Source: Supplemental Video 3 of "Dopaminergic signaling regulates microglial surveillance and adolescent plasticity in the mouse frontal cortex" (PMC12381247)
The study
The authors image microglia, the brain's resident immune cells, through a chronic cranial window over area M2 of the frontal cortex in awake, head-fixed mice. They ask how microglia behave with and without light stimulation of dopamine axons, with drugs, and at different ages.

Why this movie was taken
It is the unstimulated condition for the longer imaging series in adolescent mice; the stimulated condition is a separate movie. Mice are Cx3cr1-GFP crossed to Th-Cre, with ChR2-tdTomato virus injected into the ventral tegmental area to label dopamine axons. This single-panel greyscale movie shows the microglia (GFP); the axon channel does not appear to be shown. Two-photon imaging; each frame is a maximum-intensity projection of 30 µm depth. There are 8 frames, one every 10 min, with the printed clock running from 10 to 80 min. Scale bar 20 µm. Surveillance means the area of tissue covered by microglia over all time points combined.

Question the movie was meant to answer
Without stimulation, how do microglia and their processes behave over this period, and how much of the surrounding tissue do they cover?

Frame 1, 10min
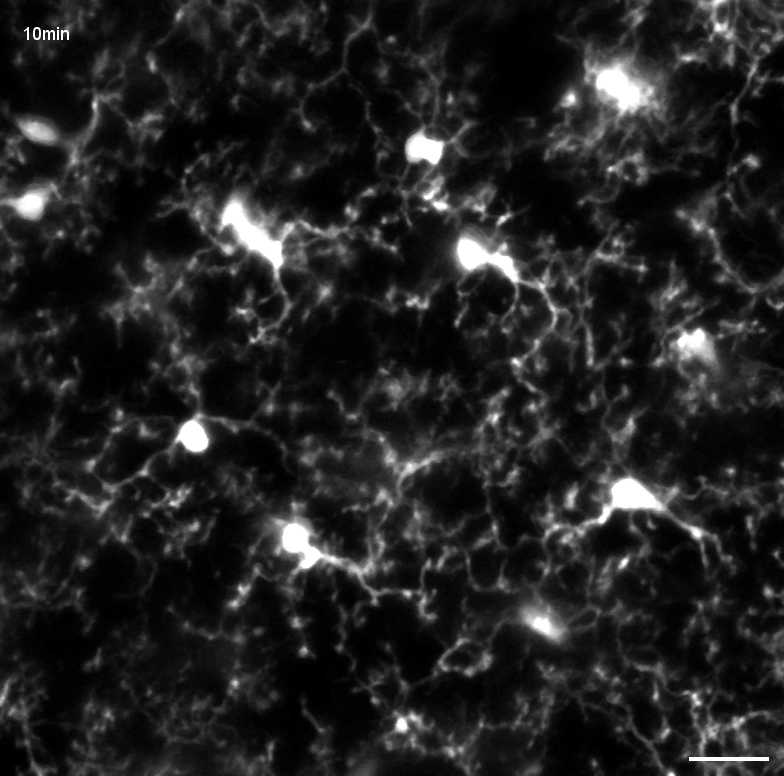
Microglia, the brain's resident immune cells, share out this patch of frontal cortex in a mosaic of branched territories. GFP expressed from the Cx3cr1 locus fills each cell, so about a dozen compact bodies, mostly some 8-10 µm across and tens of micrometres apart, stand out with their arbors. From each body a few thick primary processes divide into thin branches and fine tips that fill much of the space between cells. The dark rounded gaps they skirt are probably unlabelled neuron bodies or vessels.

In other work, cortical microglia keep their bodies nearly still while actin-driven tips extend and retract by micrometres within minutes, sampling synapses, axons and extracellular signals such as ATP. In awake mice noradrenaline signalling keeps process length and surveyed area smaller than in sleep, although the tips move faster, at about 1.4 µm/min (PMC10746140). Here the dopamine axons are left unstimulated, so the series tests how far spontaneous remodelling alone carries the processes over new tissue. Ten-minute sampling will miss many brief excursions.

At 10 min the cells look homeostatic: highly ramified, with no swollen amoeboid bodies and no processes converging on one site, as they would toward an injury. Faint or hazy cells probably lie near the limits of the 30 µm projected depth, which also makes neighbouring arbors seem to overlap. Movement cannot yet be judged.

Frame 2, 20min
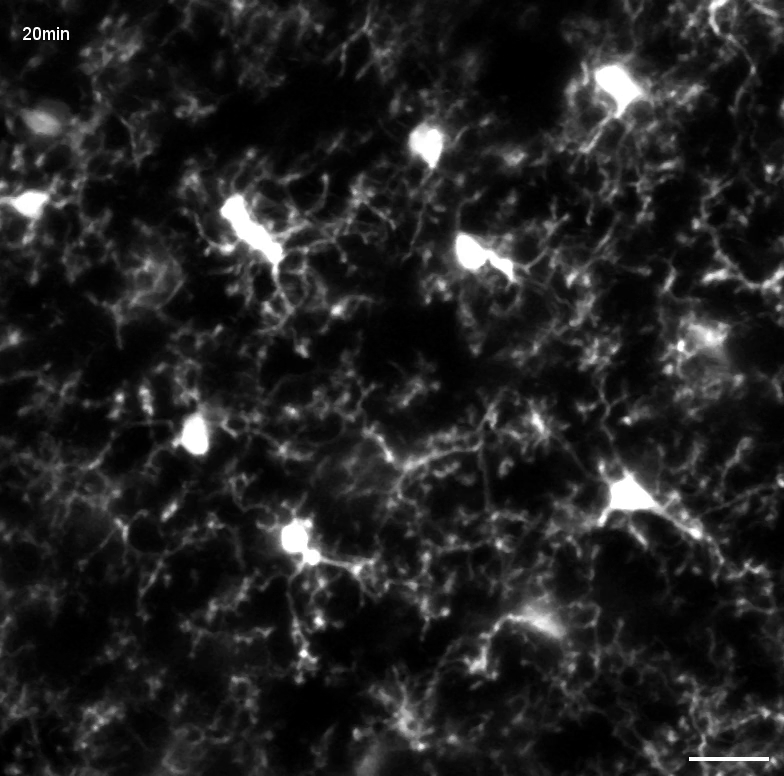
The microglia rebuild much of their arbors while holding their territories: nearly all bodies remain within a micrometre or two of where they were, but many finer branches differ. The paired-lobed cell near the centre no longer shows the roughly 30 µm forked branch it sent away from its body, and thinner branches now spread from the same pole. Below it, the triangular cell's long process on one side is reduced to a stub, while a short new process projects underneath. Some thick branches persist, so remodelling is uneven.

Probably actin-driven extension and retraction underlies much of this, but losing 30 µm in 10 min would be fast for surveillance. A slight shift in imaged depth likely contributes: one hazy cell has sharpened, while another near the edge has faded.

Gains and losses are scattered, with no common target or amoeboid rounding, which fits undirected surveillance. Tissue vacated by one branch and entered by another adds to cumulative coverage, even if instantaneous coverage barely changes.

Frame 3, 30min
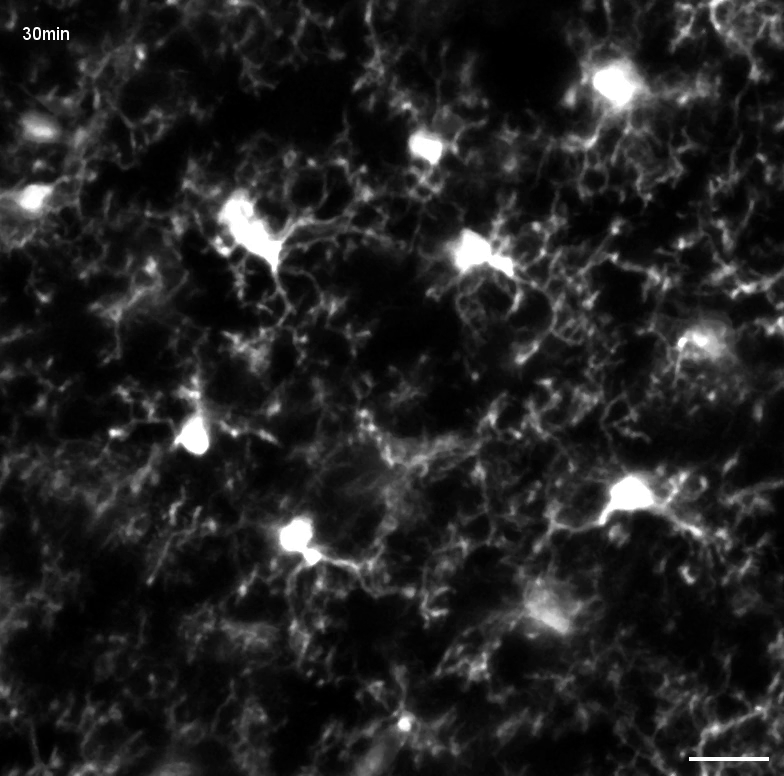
The microglia again show branches that seemed lost at 20 min, around bodies that stay within a few micrometres of their positions. The triangular cell's stub is once more a process, reaching about 12 µm farther and forking at its end, while the short process beneath it is reduced to a detached-looking spot. The paired-lobed cell near the centre has regained its branch along the same curved route of about 25 µm as at 10 min, ending at the same spot in a swollen tip. Its nearer branches curve round a dark gap about 10 µm wide, probably an unlabelled neuron body or vessel.

Extension could account for the triangular cell's regained process, since 12 µm in 10 min is close to the 1.4 µm/min reported for microglial tips in awake mice (PMC10746140). It explains less well how the paired-lobed cell could retract 25 µm and regrow it along an identical path. That branch probably left and re-entered the imaged depth. The hazy cell below the triangular one has also lost its sharp process, and several bodies look blurred or broader, so the rounder upper cell need not be turning amoeboid.

Gains and losses remain scattered, with no shared target. The newly occupied tissue would raise cumulative surveillance, though depth drift could inflate it.

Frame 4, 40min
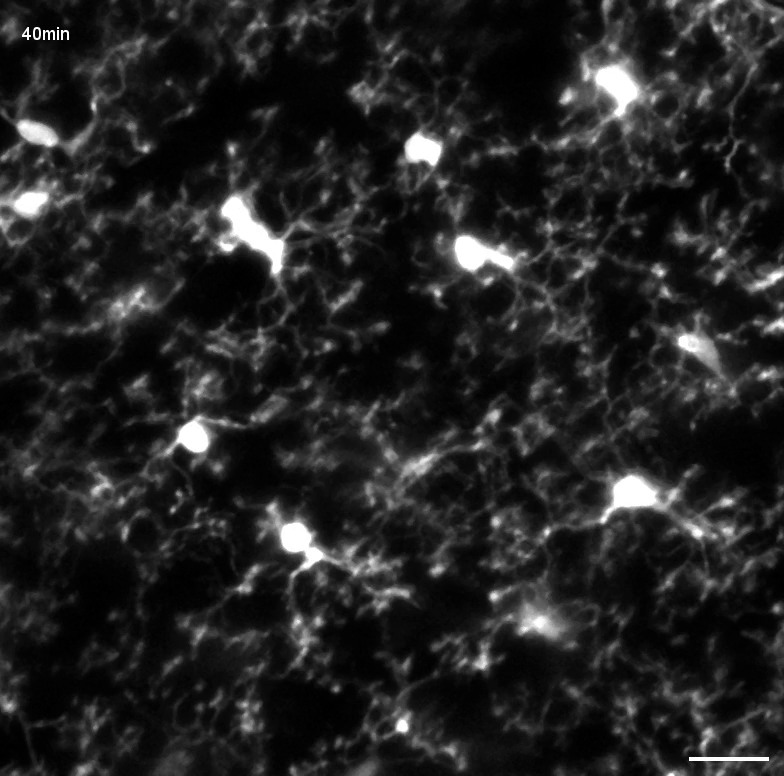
The microglia keep their main trunks while replacing the finer branches that sample tissue. The triangular cell's thick process persists on one side at roughly the same 15 µm reach, but its terminal fork has given way to a bead with a thin branch trailing from it. On the opposite side, the process now carries a broader spray of twigs. In brain slices, blocking actin polymerisation nearly abolishes surveillance while depolymerising microtubules leaves it unaffected (PMC12993954), so the changing twigs are probably actin-driven. The paired-lobed cell no longer shows its swollen tip or the outer part of the branch that carried it, but having vanished and returned once before, that branch may only have left the imaged depth.

The upper cell looks elongated again, supporting the earlier view that its rounding was optical. Two hazy cells now show compact bodies with tapering processes; their simultaneous sharpening suggests better focus or a depth shift, so some apparent new branches may simply have become visible.

Bodies stay in place and changes have no shared target, consistent with baseline surveillance that adds coverage mainly through fine-branch turnover.

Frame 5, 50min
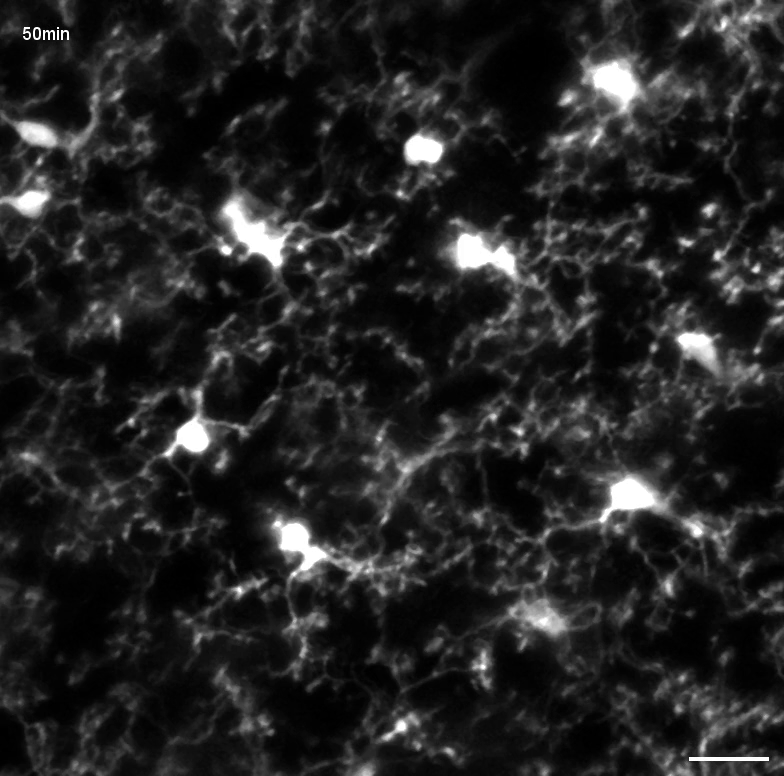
The microglia keep their bodies within a micrometre or two while redistributing fine branches, so surveillance continues without migration. The round cell left of centre shows this best: its faint upward process is now a distinct branch reaching about 15 µm and forking, on much the same route as its upward branch at 10 min, and its side process joins a twig bending the same way. The paired-lobed cell near the centre has fuller branches curving around the dark gap beneath it. The triangular cell's short upright twig has faded almost to haze.

The two-lobed cell, below and left of the triangular one, now has a fairly continuous beaded process pointing toward it. Only a fine meshwork fills the 15-20 µm or so between this process and the triangular cell's facing trunk. Neighbouring arbors therefore meet through thin twigs at most, and overlap in projection could mimic even that.

Fine branches sharpen in several arbors while some bodies gain hazy edges, so part of the gain is probably a depth shift. Still, no shared target appears, and trunk persistence with branch turnover again favours undirected sampling.

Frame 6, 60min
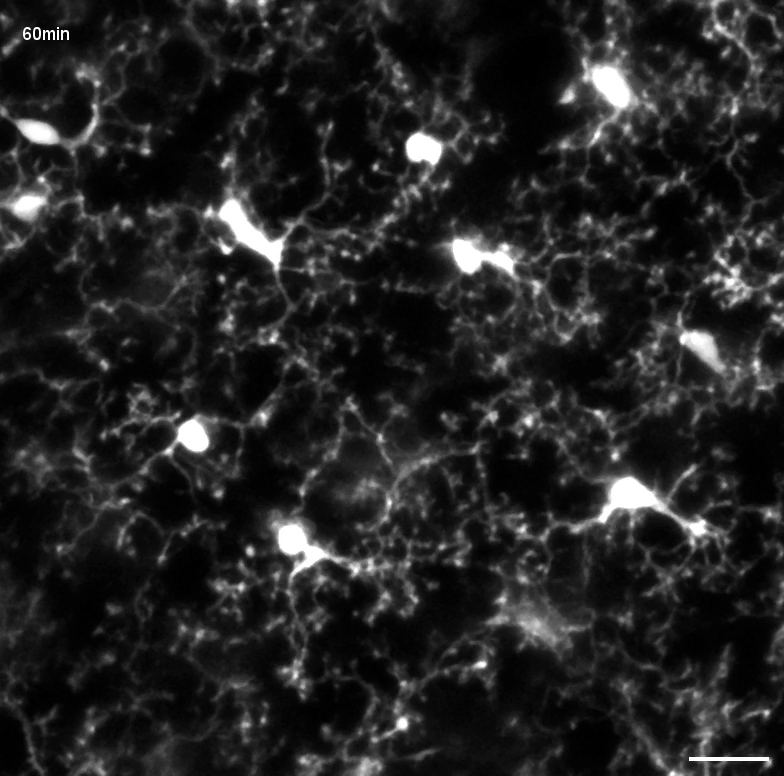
The microglia keep their bodies and thickest trunks but exchange finer branches, so local territory is resampled without migration. The round cell left of centre no longer shows the roughly 15 µm upward branch seen at 50 min, while its side process persists and now carries a downward twig of about 12 µm. Its body stays compact and sharp, which makes real retraction and extension more likely here than elsewhere. The triangular cell keeps its beaded trunk and regains its upright branch, now sharp, on the same route as at 40 min, so that branch may have persisted out of focus.

The two-lobed and triangular cells still face each other across fine meshwork, with no clear approach or withdrawal. Between the two-lobed cell and the thick process near it, thin branches now arch around a rounded, hazy region about 20 µm across. An unlabelled neuron body should look dark, and this region is brighter than the dark gap beneath the paired-lobed cell, so the haze is more likely GFP from microglia just outside focus.

The elongated cell has lost its hazy shoulder, so its broadening at 50 min was probably optical. Sharper branches alongside a more diffuse cell below the triangular one again suggest a depth or motion difference, so not every gain is growth. Without a shared target, the turnover still favours undirected surveillance.

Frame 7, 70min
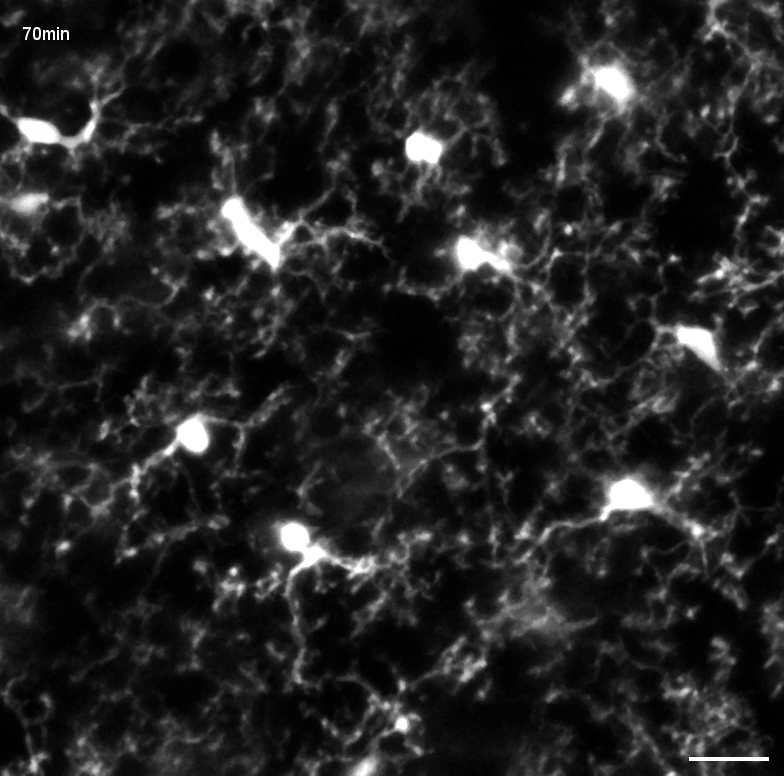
The microglia hold their bodies and most trunks, and several apparent changes now look like shifts of focus as much as resampling. The elongated cell no longer shows the forked process from its lower pole, only a blur with spots in its place. A branch of roughly 25 µm now stands out sideways toward the paired-lobed cell, whose own curved process on the facing side looks more continuous. The triangular cell's upright branch remains on its route, broader and beaded, and its process toward the two-lobed cell forms a clear line of about 20 µm. The round cell keeps the downward twig it gained at 60 min and still lacks the upward branch, so that exchange has lasted. Such exchange would add tissue to cumulative surveillance without any cell enlarging its territory.

The thin arch above the two-lobed cell has broken down to a short remnant and a bushy tuft. The haze beneath it has also dimmed, as out-of-focus GFP would if the imaged depth changed. Several cells change together: the right-hand cell and the spindle-shaped cell at the left edge brighten, while the upper right cell blurs and the hazy cell below the triangular one fades. Tilt or depth shift therefore contributes. Remaining changes are scattered, again favouring undirected surveillance.

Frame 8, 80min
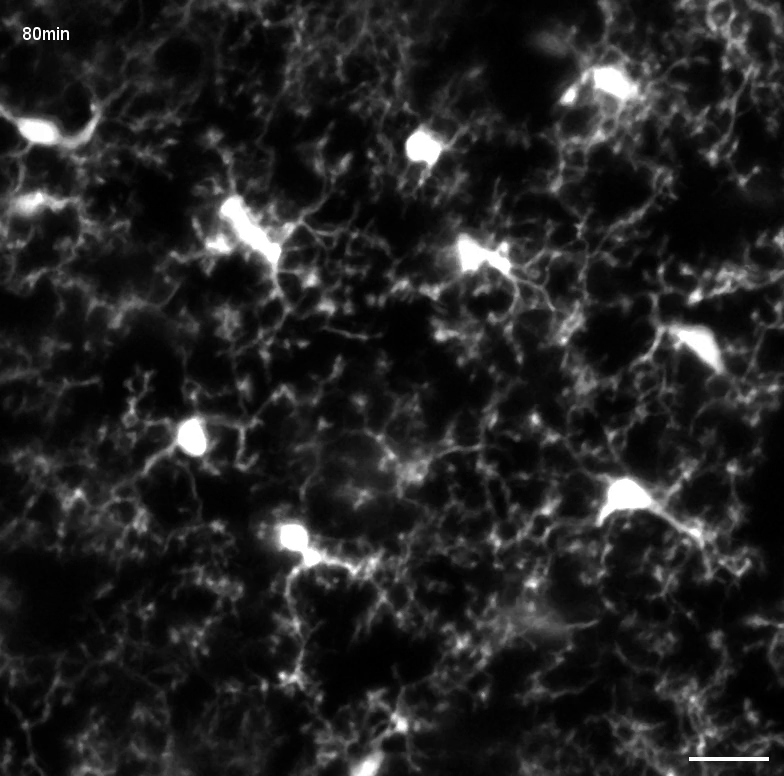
The microglia finish the series still in place, having resampled tissue around fixed bodies. The elongated cell again shows a process of roughly 15 µm from its lower pole, branching toward the round cell's territory. It takes the route and fork seen at 60 min and before, so it probably persisted unseen at 70 min. Another process now leaves the cell's opposite flank, and its 25 µm sideways branch has given way to finer twigs. The triangular cell's line toward the two-lobed cell is reduced to a stub with faint beads, while its opposite trunk and upright branch persist. The round cell keeps its downward twig for a third frame, so some fine branches last at least 20 min.

Thin branches again arch around the rounded region above the two-lobed cell, which stays brighter than the dark gaps, as out-of-focus GFP would. The upper right cell sharpens, while the hazy cell below the triangular one has almost gone and a body at the lower edge is brighter than at any earlier time, so slow depth drift still contributes.

At a middling brightness cut-off, GFP fills about 16% of the field in this frame but about 45% over all eight. Newly covered tissue falls from 7% of the field at 20 min to 3% now, because processes increasingly re-cover old ground. Across the series no cell visibly migrates, turns amoeboid or joins a shared target: undirected baseline surveillance. Any effect of dopamine-axon stimulation needs the companion movie.

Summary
Microglia divide this patch of cortex into branched territories, and each cell samples tissue by remodelling fine branches around a nearly fixed body. From 10 to 80 min well-focused bodies stay within about 1-3 µm and the arbors remain ramified. Some thick processes last: the triangular cell keeps one trunk throughout. Finer branches differ between all frames. The best-supported turnover is in the sharp round cell: its upward branch, recognisable from 10 to 50 min, is absent at 60 and not restored as a clear branch, while a downward twig gained at 60 min is still there at 80.

Other disappearances are weaker evidence. The paired-lobed cell's 25 µm branch fades at 20 min and returns at 30 along an identical path. The elongated cell's forked lower process is missing only at 70 min, and the triangular cell's upright branch fades at 50 and returns on the same route. These probably slipped out of focus or depth. A slow drift also shows: the hazy cell below the triangular one fades by 80 min while the right-hand cell, the left-edge spindle cell and a lower-edge body become clearer. Actin-driven extension and retraction probably cause much of the rest. No cell migrates, rounds up into an amoeboid form or joins a shared target.

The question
Partly answered. Without stimulation, microglia stay in place and remodel scattered fine branches, without visible convergence. At a middling brightness cut-off GFP covers about 16% of the field in each frame and 45% in all eight combined; lenient and strict cut-offs give 28% rising to 68% and 9% rising to 29%. Cumulative coverage is thus 2.4-3 times that of one frame, and each frame adds less new tissue, from 7% of the field at 20 min to 3% at 80 min.

These are estimates for one field. Depth drift, blur and noise inflate them: in the paper's one-minute unstimulated series, masks from successive frames overlap by only about a third to a half at the same cut-off. The flat coverage per frame means little, because overall brightness is nearly identical between frames and was probably equalised. Projection merges processes from different depths, and ten-minute gaps miss brief excursions. One field cannot show variation between mice. Comparing it with the one stimulated field would not settle any effect of dopamine axons, since cell layout, zoom and display scaling differ; that needs many mice.

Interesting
1. Branches of the paired-lobed cell curve around a dark space about 10 µm wide in most frames (clearest at 10, 30, 60 and 80 min), and a second dark space beside it is outlined from 50 min. They may be revisiting neuron bodies, as at the purinergic somatic junctions known from other work (PMC12782555). The larger rounded region above the two-lobed cell is hazy rather than dark, so it is probably out-of-focus GFP. Moderate confidence for the arcs, low for contact. Test: label neurons and image faster.

2. The two-lobed cell holds a descending process, only beaded at 10 min, about 25-30 µm long by 20 min and present in every later frame, with a bushy end by 60 and 80 min, while neighbouring twigs change. It may be a stabilised trunk serving a local sampling site. Moderate confidence in persistence, low in cause. Test: microtubule reporter, full z-stacks.

3. The spindle-shaped cell at the left edge keeps a smooth hooked process (10 min and 40-80 min, dim between), with another body about 18 µm away. It could be capillary-associated, or a perivascular macrophage, some of which express CX3CR1 (PMC9712536); the pair could be recent daughters. Low confidence. Test: dextran-filled vessels, P2RY12 and CD206 staining, EdU.

